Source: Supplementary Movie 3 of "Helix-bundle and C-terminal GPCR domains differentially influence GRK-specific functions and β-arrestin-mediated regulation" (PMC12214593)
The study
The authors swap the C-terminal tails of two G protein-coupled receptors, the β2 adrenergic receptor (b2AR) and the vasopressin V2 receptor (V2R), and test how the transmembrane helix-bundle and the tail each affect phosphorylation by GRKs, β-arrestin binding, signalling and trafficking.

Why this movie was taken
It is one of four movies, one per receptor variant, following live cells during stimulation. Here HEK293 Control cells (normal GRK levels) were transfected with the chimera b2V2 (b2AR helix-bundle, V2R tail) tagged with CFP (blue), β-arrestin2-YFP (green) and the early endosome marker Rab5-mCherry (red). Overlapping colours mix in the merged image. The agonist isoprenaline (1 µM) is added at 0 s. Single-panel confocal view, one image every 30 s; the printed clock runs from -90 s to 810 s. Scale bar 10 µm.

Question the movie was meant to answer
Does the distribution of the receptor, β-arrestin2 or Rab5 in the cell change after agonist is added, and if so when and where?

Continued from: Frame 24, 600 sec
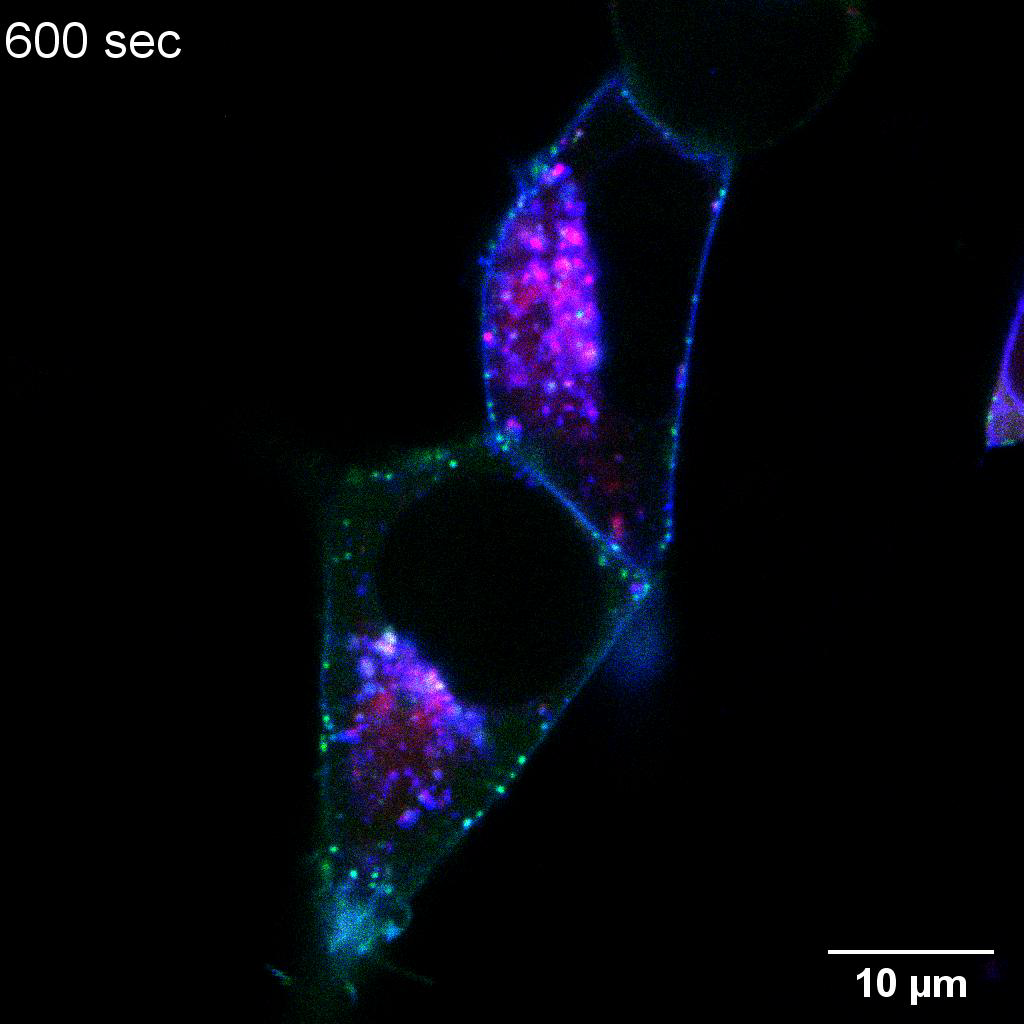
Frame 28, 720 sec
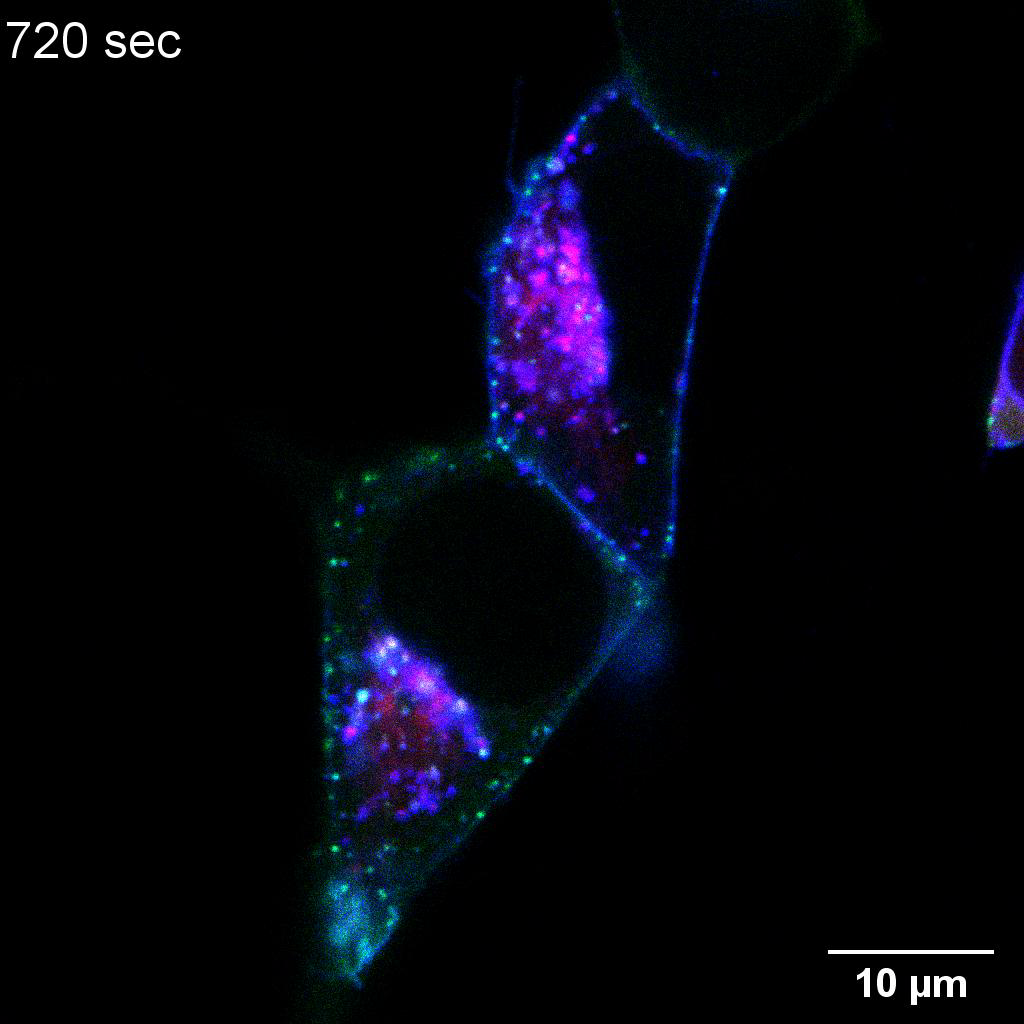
Both cells continue to concentrate β-arrestin2 on b2V2-bearing endosomes. In the lower cell, the triple-marker spot against the nucleus persists throughout. On the pool's outer flank, a vesicle rich in receptor and arrestin becomes distinct by 660 s and is brighter at 720 s. It shows little Rab5, although a neighbour with receptor and Rab5 has little arrestin. This vesicle may be a carrier not yet fused with an early endosome, or one that has matured past Rab5. Another arrestin-bearing spot ends up at the pool's opposite corner, so loading now reaches both flanks.

In the upper cell, arrestin-bearing vesicles are now scattered across the pool and clustered on its nuclear side, most of them Rab5-positive. Near the cell contact, the elongated Rab5 structure resolves into several vesicles at 630 s, at least one carrying receptor and arrestin, shows a brief tubule at 660 s, and has largely left this plane by 720 s. That makes it weak evidence for stable delivery there.

The lower cell's receptor outline fades further, to well under its resting level along both the nucleus-side and opposite free edges, while the upper cell's stays much stronger. Arrestin puncta remain at the surface in both cells, so endosomal arrestin adds to surface recruitment without replacing it, consistent with stable, V2R-tail-supported binding.

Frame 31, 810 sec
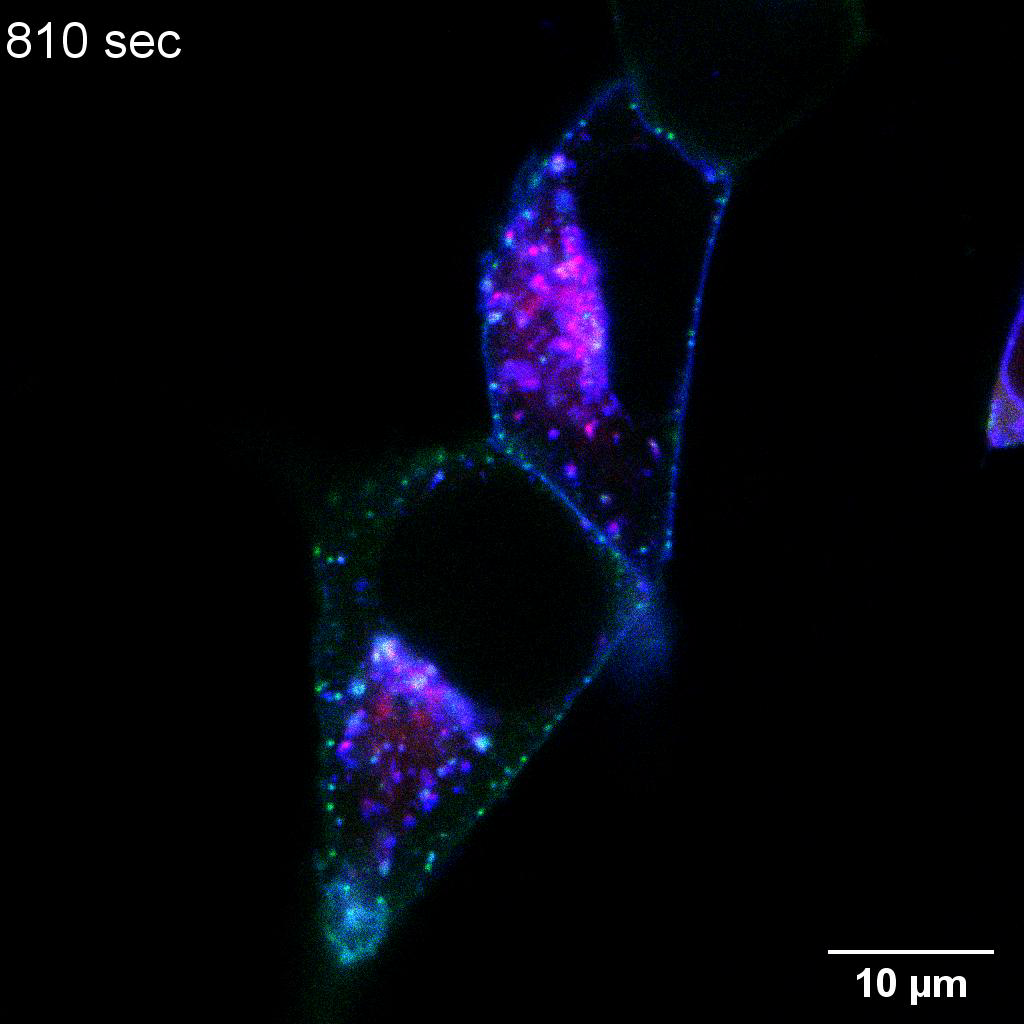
Β-arrestin2 now sits with b2V2 on many vesicles in both cells, while part of the surface response continues. In the lower cell, the triple-marker spot against the nucleus and the arrestin-bearing spot at the pool's opposite corner both persist. Receptor vesicles, some with arrestin, spread from the pool toward the tapered end, probably along microtubules. In the upper cell, arrestin also becomes clearer on vesicles along the pool's outer flank by 780 s, and a large vesicle near the upper end keeps all three markers throughout. Rab5- and receptor-positive vesicles, some with arrestin, reappear near the cell contact from 750 s, so their earlier fading was probably movement through the plane rather than loss.

Over the whole movie, arrestin moves to the membrane within a minute, then partly onto internal receptor vesicles, first as small spots from about four minutes and increasingly to the end; most of these overlap Rab5. Rab5 itself shows no comparable redistribution. The receptor outline along the lower cell's free edges beside and opposite the nucleus ends at roughly half its starting brightness, and the upper cell's right and contact edges lose about a fifth, so net internalisation is likely but incomplete. This fits agonist activation of the β2AR bundle combined with lasting arrestin retention by the V2R tail, although this movie alone cannot separate their contributions.

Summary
These HEK293 cells use β-arrestin2 to shut off and internalise an activated GPCR. Before agonist (-90 to 0 s), b2V2 lines the plasma membrane and fills vesicles, many Rab5-positive, while β-arrestin2 is diffuse in the cytosol. After isoprenaline, arrestin forms surface puncta, faintly by 30 s and clearly by 60 s, as the cytosolic pool dims. GRK-phosphorylated V2R tails on activated bundles probably capture it, and the puncta are probably clathrin-coated pits; neither phosphorylation nor clathrin is labelled here. In other HEK293 work a similar β2V2R chimera internalises with β-arrestin2 after isoproterenol (PMC9681205). Puncta strengthen to about 180 s in the upper cell and then weaken by about 40%, but level off in the lower cell. From about 240 s small arrestin spots appear on internal receptor vesicles in both cells, and from 300 to 390 s larger ones load in the lower cell; most overlap Rab5. Internalising complexes probably supply these endosomes, although arrestin could also bind receptors already there. From about 480 s the lower cell's receptor outline thins along two of its free edges, to roughly half by 810 s. Many receptor vesicles stay arrestin-poor and surface puncta remain, so the transfer is partial.

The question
Mostly yes. β-arrestin2 clearly redistributes: from cytosol to surface puncta by 60 s (compare 0 and 60 s), then partly onto internal receptor vesicles from about 240 s (240, 360, 600 and 810 s). The receptor changes later and less evenly: the lower cell's outline fades on two sides while its juxtanuclear pool becomes denser (compare 240 and 720 s), which suggests net internalisation, though membrane tilt or focus could contribute. The receptor dimming at 150 to 210 s affects the whole field and is not biological. Rab5 vesicles move before and after agonist without clear redistribution, but most deep arrestin spots overlap Rab5, about 70 to 90% against roughly 20% at nearby shifted positions. Crowding in a merged single plane still limits claims of shared compartments. In the companion β2AR movie, arrestin forms weaker surface puncta and stays largely cytosolic, and at 810 s receptor vesicles carry little of it; in the V2R movie it gathers internally as here. That supports a role for the V2R tail, from only a few cells.

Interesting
1. The upper cell's surface arrestin peaks near 180 s and falls by about 40% by 330 s, as internal spots appear; the lower cell's stays level. A first synchronous wave of pits may be pinching off, or bleaching may contribute. The timing is clear, but the cause is uncertain. TIRF imaging with a clathrin marker and dynamin inhibition would test this.

2. The upper cell loses its cytosolic arrestin sooner: about 40% remains at 90 s, against about two thirds in the lower cell. It starts with less cytosolic arrestin, has a brighter receptor outline, and its puncta hold more receptor per arrestin, so arrestin is probably limiting. Arrestin-rich, receptor-poor puncta in the lower cell are present by 90 to 120 s and do not clearly become commoner, so they fit its lower receptor level better than receptor leaving the pits; FRET could also dim CFP there. Bleaching contributes to the cytosolic loss but does not explain the difference. Titrating arrestin expression would test this.

3. Each cell has a juxtanuclear arrestin spot before agonist, elongated in the upper cell and clearly paired in some cells of the V2R movie. β-arrestin2-GFP marks the centrosome in other cells (PMC2579577), so that identity is moderately supported. A pericentrin or γ-tubulin marker, with and without co-expressed receptor, would test this.

